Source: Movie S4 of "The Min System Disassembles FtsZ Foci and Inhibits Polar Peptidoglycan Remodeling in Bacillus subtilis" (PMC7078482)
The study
The authors grow the rod-shaped bacterium B. subtilis in a microfluidic device whose narrow channels (1.0 to 1.6 µm wide, 1.0 µm high) trap cells and confine growth to one dimension. They measure growth, division and the behaviour of the division protein FtsZ in wild-type cells and in cells lacking MinD, a membrane-associated protein that activates the FtsZ inhibitor MinC.

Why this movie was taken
It shows the minD mutant (strain DK5155, transposon insertion in minD, also ΔepsH to prevent biofilm), for comparison with a matching wild-type movie. Red (false colour) is cytoplasmic mCherry, marking cell bodies; a local dip in red is used to identify cell boundaries after division. Green (false colour) is mNeongreen-FtsZ expressed from the native site. Single merged view with several horizontal channels; LB medium, 37°C. 200 frames, one every 2 min, over 400 min. No clock or scale bar is visible.

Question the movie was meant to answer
Without MinD, where does FtsZ gather in the cells, how does its signal change over time, and how do the cells grow and divide?

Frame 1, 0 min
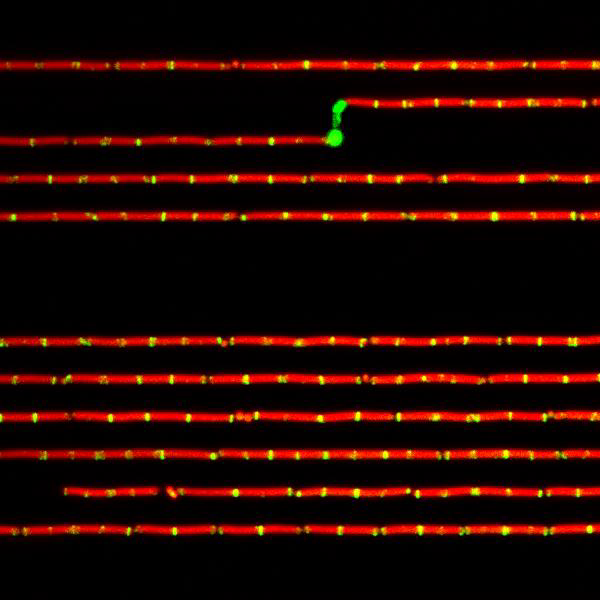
These are *B. subtilis* cells held end to end in narrow channels, so growth and division play out along one line. To divide, a cell gathers FtsZ, a tubulin-like protein, into a ring that recruits the machinery building the cross-wall. From other work, MinD, held near new septa and poles by DivIVA and MinJ, activates MinC there, which keeps FtsZ from reassembling beside a completed septum and helps dismantle the old ring. These cells lack MinD, so the movie tests whether FtsZ lets go of used sites and what its retention costs in growth and division.

The cells already look like an established mutant population. mCherry runs in long stretches with few dips, so many cells are elongated and carry several FtsZ structures each. Some structures are tight bands across the cell, as expected of condensed rings; others are loose, patchy clusters, probably rings assembling or coming apart. In the close-up, paired FtsZ signals flank several mCherry dips, placing FtsZ at the new poles of both neighbours, as expected if it is not cleared. Small, short mCherry bodies at some boundaries are probably minicells from divisions near a pole. One frame cannot show whether polar FtsZ persists or is reused.

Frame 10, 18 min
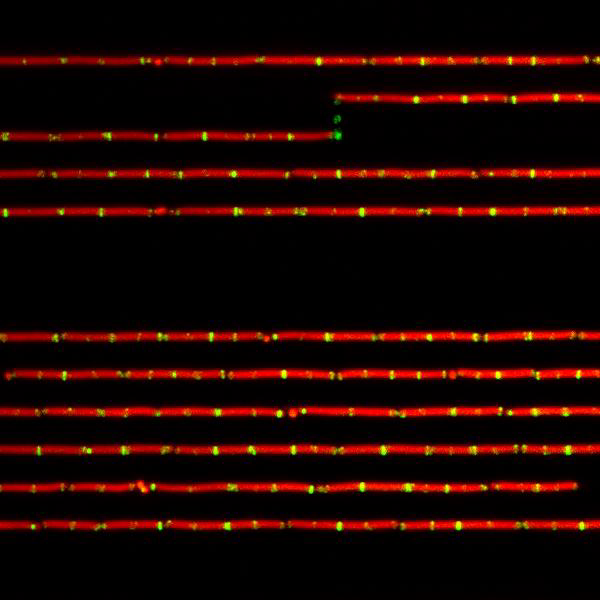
FtsZ is staying at finished division sites while the cells keep growing. In the channel that ends in a free cell tip, a pair of FtsZ signals already flanks one mCherry dip at the start, and both remain at the two new poles for about 16 min, weaker by 18 min. During that time the stretch just beyond lengthens by roughly a third, so growth continues. That persistence is what I would expect without MinC activation at new poles, though release by slow turnover would look similar until we see how these signals end.

The far end of the same stretch shows a division: a compact FtsZ band becomes patchy within 4 min, mCherry dips there by about 8 min, and by 14 min the neighbour has detached and been carried off, leaving a faint FtsZ signal at the exposed pole. In another channel, a tight ring is replaced by paired signals around a dip.

In the third lower channel, two small mCherry bodies sit between FtsZ-bearing poles and do not elongate, strengthening the minicell reading. One vanishes between 14 and 16 min, leaving an empty gap of its own size while the other stays, so it more likely lysed than drifted away.

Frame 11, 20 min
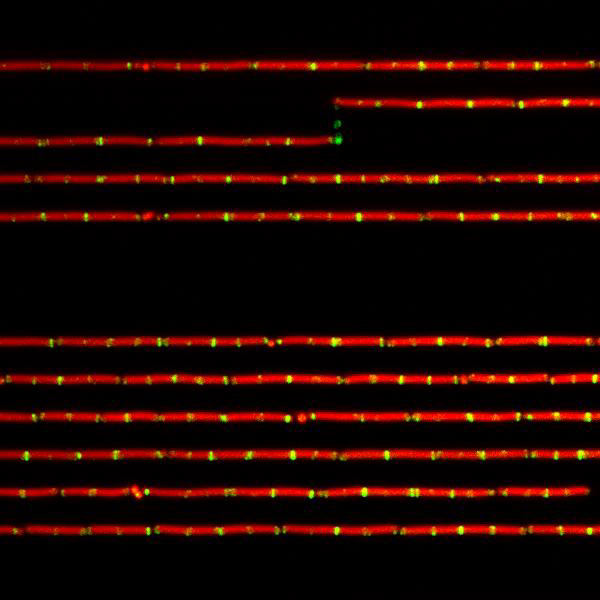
FtsZ remains at completed division sites while other structures gather elsewhere in the same cells. At the boundary nearest the free tip, both new poles still carry FtsZ, and the tip-side signal is clearer than at 18 min. The weakening I noted then was therefore probably fluctuation, not the start of release. The stretch beyond also lengthens slightly.

In the neighbouring channel, a patchy FtsZ structure close to a signal pair becomes a compact band, as expected if loose filaments are condensing into a ring. It probably draws on free FtsZ or FtsZ turning over from other structures, but nothing here shows subunits moving from the poles. In the free-tip channel, a broad structure resolves into two close bands with no clear mCherry dip between them. That could be early splitting around a septum or a ring still being remodelled.

The presumed minicells still do not elongate.

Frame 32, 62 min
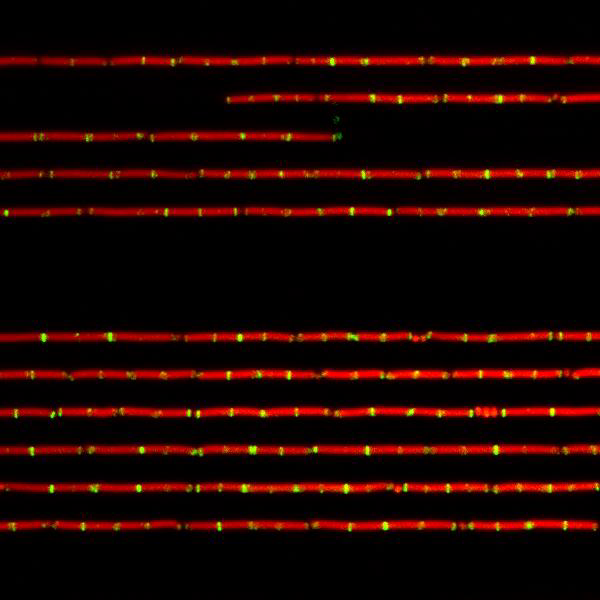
Retained polar FtsZ is reused, turning one old division site into several minicells. In the third channel of the lower group, a single round mCherry body lies between two FtsZ signals at 20 min. Both signals loosen into patches from about 24 min, and dim small bodies emerge in their place, one on each side of the original, by about 40-44 min. From 48 min a row of roughly three lies there, and by 56-62 min FtsZ is compact again at both flanking poles. The simplest reading is that the structure left at each long cell's pole remodels and closes another septum, after which FtsZ gathers again on the long-cell side. I cannot resolve each constriction, and separation of previously overlapping bodies is a much weaker alternative. In *min* mutants studied elsewhere, two to four minicells in a row were likewise attributed to division machinery that is not dismantled [PMC2844427].

In the channel above, a terminal cell carries a minicell next to an FtsZ band. By 40 min the minicell has gone, leaving bright FtsZ at the exposed pole, so the structure outlasts that division.

Meanwhile the long cells keep growing, pushing other minicells out of view. In *minD* mutants generally, minicells lack chromosomes, so these divisions probably cost the population useful septa rather than elongation.

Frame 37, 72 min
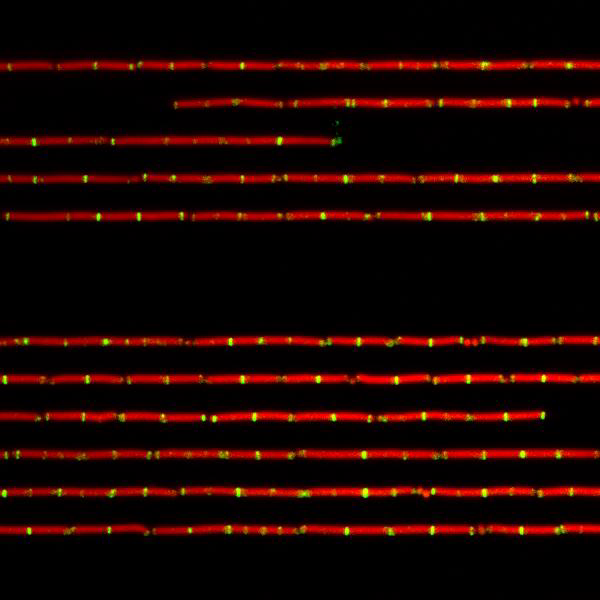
The chains are breaking at minicell sites, and the long cells keep FtsZ at the poles this exposes. In the third lower channel, the minicell row stays flanked by FtsZ until 68 min, loosens by 70 min with a gap beside the far neighbour, and is gone with that neighbour by 72 min. The surviving cell still carries a bright FtsZ signal at its tip, so that signal belonged to the long cell rather than the minicells. The channel above loses its outer cells by 66 min and likewise exposes a pole with FtsZ. Autolysins probably cut the shared wall, and growth or flow then pulls the pieces apart.

In the first lower channel, a minicell pair moves with the chain, flanked by FtsZ but not elongating. Meanwhile, in the channel with the stationary end, a patchy structure in the terminal cell sharpens into a compact band, so polar retention does not prevent new ring assembly. Whether the newly exposed poles divide again is not yet visible.

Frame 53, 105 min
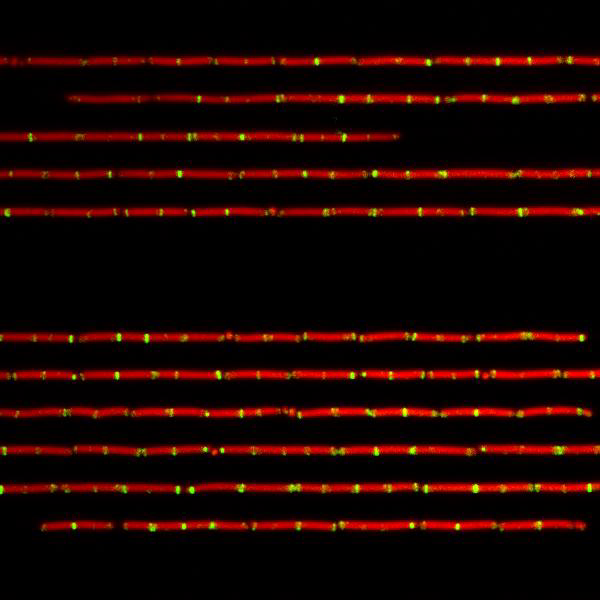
The mutant keeps recycling used sites into minicells, yet it still places rings mid-cell. In the third lower channel, one boundary that begins as two FtsZ signals around an mCherry dip has gained a small body between them by 88 min, with FtsZ still on both sides. By 105 min the outer neighbour has gone, and that body caps the chain with FtsZ next to it. This strengthens the polar-reuse reading, though which neighbour divided is unclear.

In the channel whose end was stationary until about 94 min, the terminal cell's compact ring loosens at about 90 min and resolves into paired signals by 105 min, while the stretch beyond nearly doubles. mCherry shows no dip between them yet, so this is probably a septum closing rather than two separated cells. A new band arises near the middle of that stretch from about 84 min and is bright by 105 min, so mid-cell placement does not need MinD. Nucleoid occlusion by Noc is not an obvious substitute, since *B. subtilis* lacking Noc also divides mostly mid-cell [PMC7858058].

Chains also lose outer cells at minicell sites in the first and last lower channels. The first later breaks again at a paired-signal boundary, leaving bright FtsZ on the survivor's pole.

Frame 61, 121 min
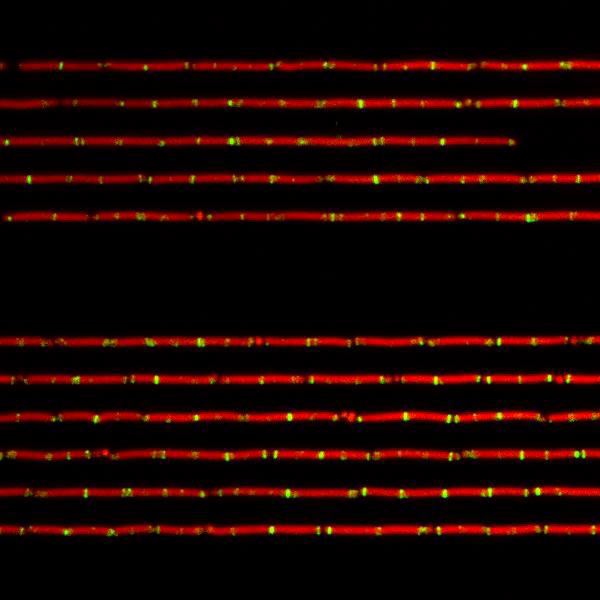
The mutant divides beside old poles without slowing growth. In the free-tip channel, the stretch between the nearest signal pair and the tip lengthens by about a third in 16 min, implying a doubling time under 40 min. Its compact FtsZ ring stays slightly short of the middle, as if anchored while wall is added on both sides. The ring shows no mCherry dip yet, so it is probably still building a septum. The pair persists throughout, and FtsZ at the tip is clearer.

Polar reuse gains another case: in the first lower channel, two FtsZ signals around a dip move apart and a small body appears between them by 119 min, probably a new minicell. An existing minicell in the channel below stays flanked by FtsZ without elongating.

Meanwhile, in the fourth lower channel, faint FtsZ midway between two older sites sharpens into a band by 113 min. The fifth upper chain breaks at a paired-signal boundary, and FtsZ stays at the exposed pole.

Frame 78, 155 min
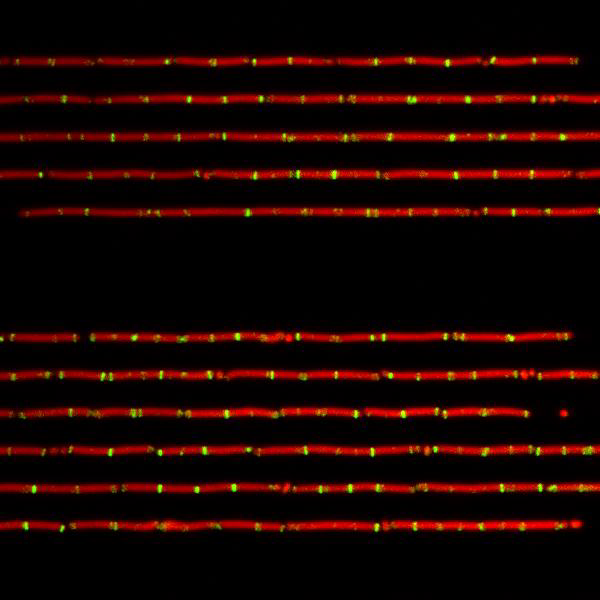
The mutant keeps turning used division sites into minicells, and the chains then break at those sites. In the fourth lower channel, a boundary has FtsZ at both poles at 121 min, broad on one side and with a loose patch beside the band on the other. The broad structure parts by about 127 min, and a dim small mCherry body lies between it and the dip. Only afterwards, from about 135-137 min, does FtsZ tighten into a compact band on that long cell's pole, while the body grows clearer and brighter and stays flanked at 155 min. So polar FtsZ here seems to loosen as the extra septum closes and then to re-gather on the long-cell side. In the second lower channel, a flanked dip likewise resolves into a row of small bodies.

In the third lower channel, the outer cell separates by 149 min, leaving one minicell on the chain. By 155 min that minicell is free, and FtsZ remains on the long cell's exposed pole. In the fifth upper channel, a minicell is also freed between parted cells, but the surviving pole carries only faint FtsZ, so retention varies. That survivor's tip still advances steadily, pushed by growth.

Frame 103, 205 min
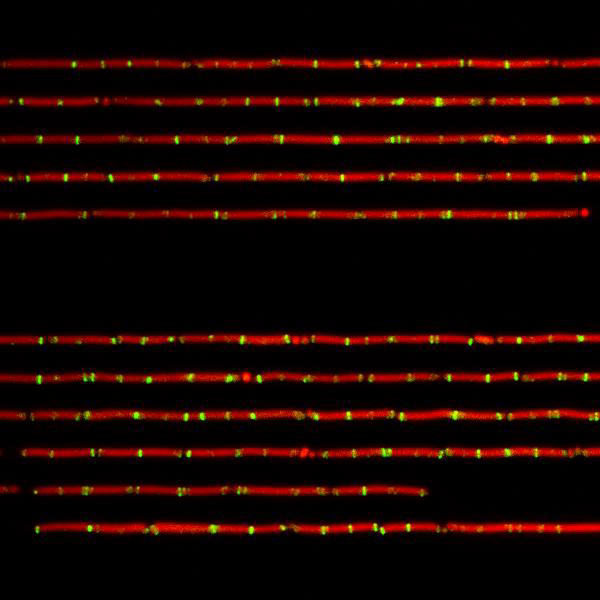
The mutant keeps growing quickly while more used sites yield minicells and then become break points. In the first lower channel, a pair of FtsZ signals becomes a denser cluster by 171-181 min, then parts around small mCherry bodies by 197 min. This again fits polar FtsZ reassembling and closing extra septa.

The fifth lower channel shows the breakage stepwise. Its outer cell leaves at a minicell pair between 181 and 189 min, leaving one minicell on the tip; that body is gone by 205 min, yet the long cell's pole still carries FtsZ. The fifth upper chain also ends up capped by a minicell, but with only faint FtsZ beside it.

Flanked minicells in the second and fourth lower channels survive without elongating. By contrast, in the last lower channel, the stretch between one exposed pole and an internal boundary lengthens by about a third from 189 to 205 min, so extra septation still exacts no obvious growth cost.

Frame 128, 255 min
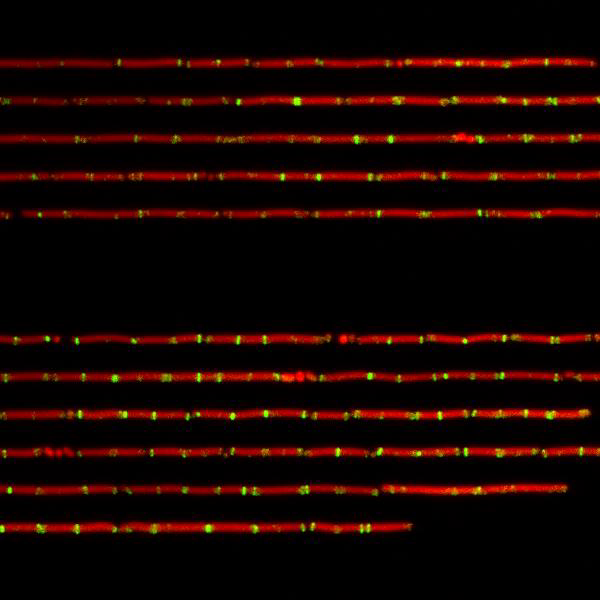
Polar sites that already produced minicells are still being used for division. In the second lower channel, a single minicell lies between two FtsZ-bearing poles at 205 min. FtsZ loosens at both poles, and dimmer small bodies emerge there from about 231-235 min, making roughly three by 255 min, with FtsZ on both sides. In the fourth, one or two bodies become a row of three or more. Repeated septation at the adjoining poles fits best, because the new bodies appear where the loosening FtsZ was.

Minicells can also be lost. In the first lower channel, one of a flanked pair vanishes between 245 and 247 min, leaving an empty space beside the other, so it probably lysed.

The third lower channel shows the whole sequence: an FtsZ cluster at one boundary gives way to a small body by 239 min, and by 255 min the chain has broken there, leaving bright FtsZ at the survivor's pole. Retention is uneven, however: breaks in the second and last lower channels expose poles with only faint FtsZ.

In the fifth lower channel, the newly terminal stretch has brighter mCherry and patchy FtsZ, and lengthens only about 15% from 239 to 255 min. It may be growing slowly and diluting mCherry less, but neighbouring chains still advance quickly.

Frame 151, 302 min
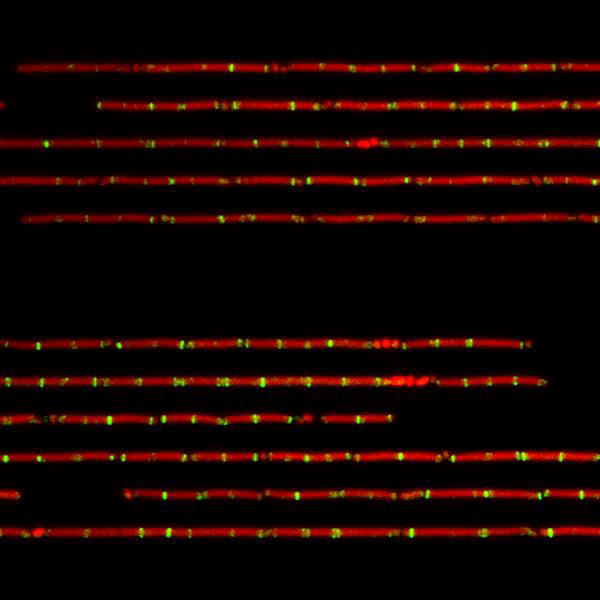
The mutant keeps adding minicells at old sites, but polar FtsZ is not permanent. In the first lower channel, a bright single minicell at 255 min gains a dimmer body on each side by 285 min, where loose FtsZ lay at both adjoining poles, again consistent with repeated polar septation. The new bodies brighten steadily through 302 min.

In the second, the chain parts beside its minicell row by 271 min. The detached stretch, free at both ends, still lengthens about 10% by 277 min, implying a doubling time near 45 min through its own growth. Its exposed pole carries bright FtsZ at first, but the signal is faint from about 285 min, probably through subunit turnover without MinC activation.

In the fifth, a long stretch with sharp FtsZ bands at 269 min dies abruptly. By 271 min every band has dissolved into an even FtsZ haze along its length, and mCherry is about a fifth brighter. By 277 min both signals are gone, apart from a trace of FtsZ, while the neighbouring cells' ends stay put. Simultaneous ring collapse before the loss of contents points to lysis rather than displacement. Loss of membrane potential or energy is a plausible trigger, but nothing here reports it. The other bright terminal stretch is gone by 285 min, apparently carried away.

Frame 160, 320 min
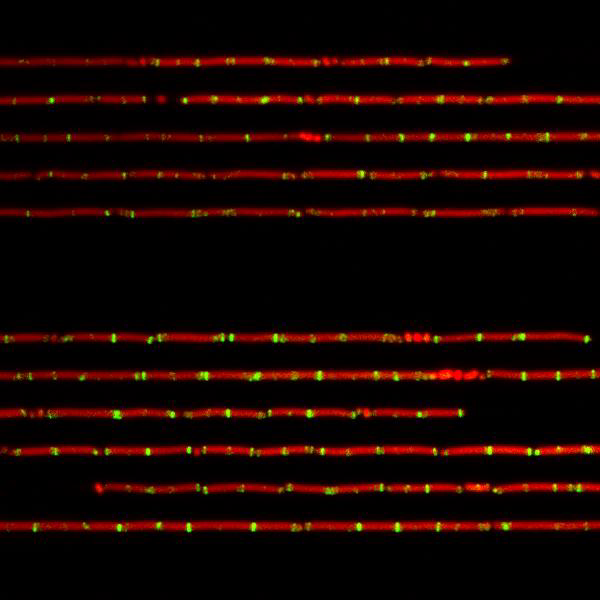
The cells keep growing and breaking at used division sites, where FtsZ usually stays on the long cells' poles. In the second upper channel, closely spaced FtsZ signals at one boundary give way to a small mCherry body by about 314 min. By 320 min the chain has parted around that minicell, leaving FtsZ on both exposed poles. The fifth lower chain breaks at a signal pair between 308 and 310 min, again leaving bright FtsZ on the survivor.

In the third lower channel, growth closes the gap behind the outer cell, which lengthens by about a quarter in 18 min. It keeps FtsZ at its tip throughout, while its mid-cell ring becomes patchier by 318 min, perhaps as septation advances.

Also in the fifth, the cell facing the emptied space across from the chain repeats the sequence of its lost neighbour. Its FtsZ signal spreads and rises from 302 to 306 min, mCherry collapses between 304 and 308 min, and the FtsZ residue fades by 314 min. Soluble protein leaking out while FtsZ polymer or membrane-bound FtsZ lingers would explain this order and supports lysis, although the cell lies partly out of view. Existing minicell rows still show no clear elongation.

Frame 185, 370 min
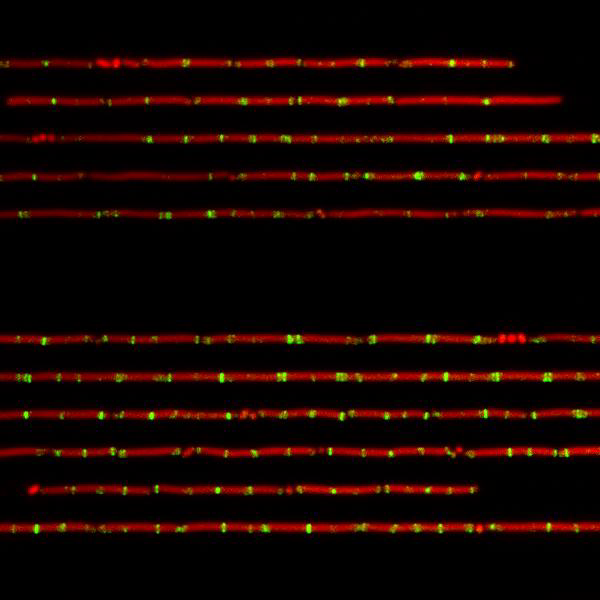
The mutant's long cells keep growing quickly while old division sites go on producing minicells and breaking. By 362 min the fifth lower chain is free at both ends. It then lengthens about 15% in 8 min, a doubling time near 40 min. With both ends in view, this growth must come from the cells themselves. The second upper chain's last stretch, between its ring and its tip, lengthens by about a third from 348 to 364 min, a similar rate.

In the fourth lower channel, paired FtsZ signals around a dip persist from 320 min, small bodies appear between them by about 354 min, and FtsZ still flanks a minicell at 370 min, again consistent with polar reuse. In the third, FtsZ loosens beside a dip at about 340-346 min, and at least two small bodies take its place by 350 min. They start no brighter in mCherry than the long cells but reach about one and a half times that level by 370 min. Undiluted old protein alone would not rise, so slowly maturing mCherry, or blurring of the smallest bodies at first, probably contributes. Meanwhile the three-minicell row in the first lower channel barely elongates in 50 min.

The first and second upper chains both break at minicell sites by 370 min. The first leaves FtsZ on the exposed pole and the second almost none, so retention is common but not obligatory. In the third upper channel, a minicell row opens at 354 min, then closes as the pieces are pushed together.

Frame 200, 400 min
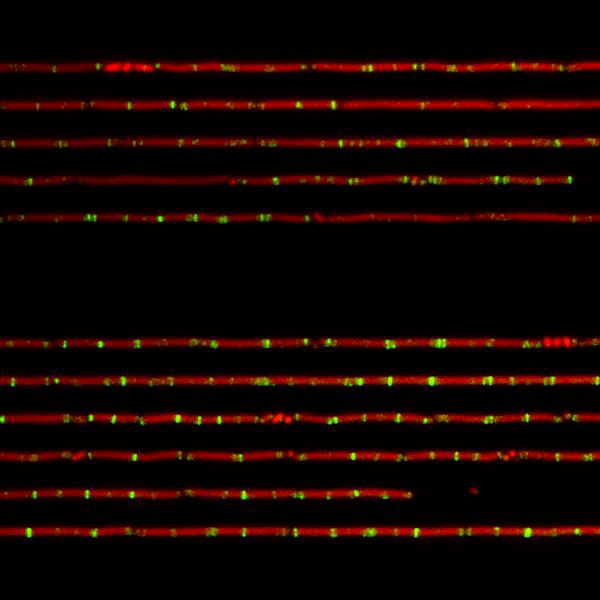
The mutant ends the movie still dividing at old sites and, in most chains, growing quickly. The fifth lower chain, free at both ends, lengthens about 20% from 370 to 380 min, a doubling time near 40 min. By 390 min it has broken at a minicell, and by 400 min its outer cells are gone, leaving patchy FtsZ on the exposed pole. The fourth upper chain breaks after 394 min beside a minicell, and FtsZ stays bright on its tip.

In the third lower channel, a small body appears between paired FtsZ signals by about 380 min, again fitting polar reuse. FtsZ stays compact on one side, but from about 386 min the other signal spreads into a loose patch away from its pole, so retained FtsZ is still being remodelled. The first lower minicell row stays the same length.

In the second upper channel, a ring gives way to a dip with almost no FtsZ, while faint FtsZ gathers mid-cell in the adjoining stretch, so release and central assembly still occur.

One dim stretch in the fourth upper channel barely lengthens, by about a tenth in 30 min, and nearly lacks FtsZ. It is probably unhealthy, so fast growth is not universal.

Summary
*B. subtilis* divides by gathering FtsZ into a ring that directs cross-wall synthesis. From other work, MinD normally activates MinC near new poles, clearing FtsZ from used sites. Without MinD, FtsZ often stays beside completed divisions while new rings assemble elsewhere in the same long cells. A signal pair flanking one mCherry dip persisted from 0 to 20 min.

Used sites then yielded small mCherry bodies, probably minicells. At the clearest sites (24-48, 121-155, 205-255 and 340-350 min), FtsZ loosened at a long cell's pole, a small dim body appeared where it had been, and FtsZ often gathered again on the long-cell side. Repeats built rows of about three. Most minicells barely elongated, two vanished abruptly (16 and 247 min), and chains often broke beside them (72, 155, 255 and 390 min), usually leaving FtsZ on the long cell's pole. Long cells kept growing: the stretching of whole chains gives a median doubling time near 40 min, slowing from about 35 to 45 min. A few fared badly: in one stretch every FtsZ band dispersed at 271 min and the contents were lost by 277 min, its neighbour followed at 302-314 min, and one dim stretch barely grew by 400 min.

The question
FtsZ gathers in bands along the cells, including near mid-cell, and in pairs at the new poles beside finished divisions. Loose patches sharpen into bands (20, 72 and 113 min), which give way to paired signals and mCherry dips. Polar FtsZ commonly persists and is reused (62, 155, 302, 380 min), although it sometimes fades (about 285 min). Long cells grow quickly, dividing both centrally and near poles.

The movie answers the location and persistence question clearly, growth fairly well, and ring dynamics partly, because individual constrictions are not resolved. The matching wild-type movie supports a role for MinD: there FtsZ leaves the division site promptly and reappears at the next mid-cells, so FtsZ flanks about one mCherry dip in eight, against nearly half here. Wild-type chains doubled in about 34 min by the same measure, so the mutant may grow slightly slower, but one movie of each cannot settle that.

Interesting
Minicells brighten with age in mCherry. Three followed from their appearance began near the brightness of long cells and reached about 1.7 to 1.9 times it within 40-50 min. Some older ones were already brighter by about 20 min, and near-saturated long cells hide part of the contrast at 0 min. Stable protein left undiluted would hold steady, not rise, so mCherry that matures slowly after growth stops probably adds to it; blurring of the smallest bodies could exaggerate the rise. The brightening is clear, its cause a guess. Unsaturated single-cell intensities, a translation block and a faster-maturing reporter would separate these.

Chains often part at minicells. Repeated septa may offer autolysins several walls to cut, or small cells may be mechanically weak or lyse. I am moderately sure of the association, but breaks also occur at ordinary pairs. Break frequency per boundary, with and without LytF or LytC, would test it.

Exposed poles vary from bright FtsZ to almost none (155, 255, 370 min). Turnover, pole age, leftover division proteins or nearby rings competing for FtsZ could explain this. In *min* mutants elsewhere, other division proteins also stay at young poles [PMC2844427]. The variation is clear, its source a guess. Tracking pole age and FtsZ together with a late division protein, plus photobleaching recovery, would distinguish them.

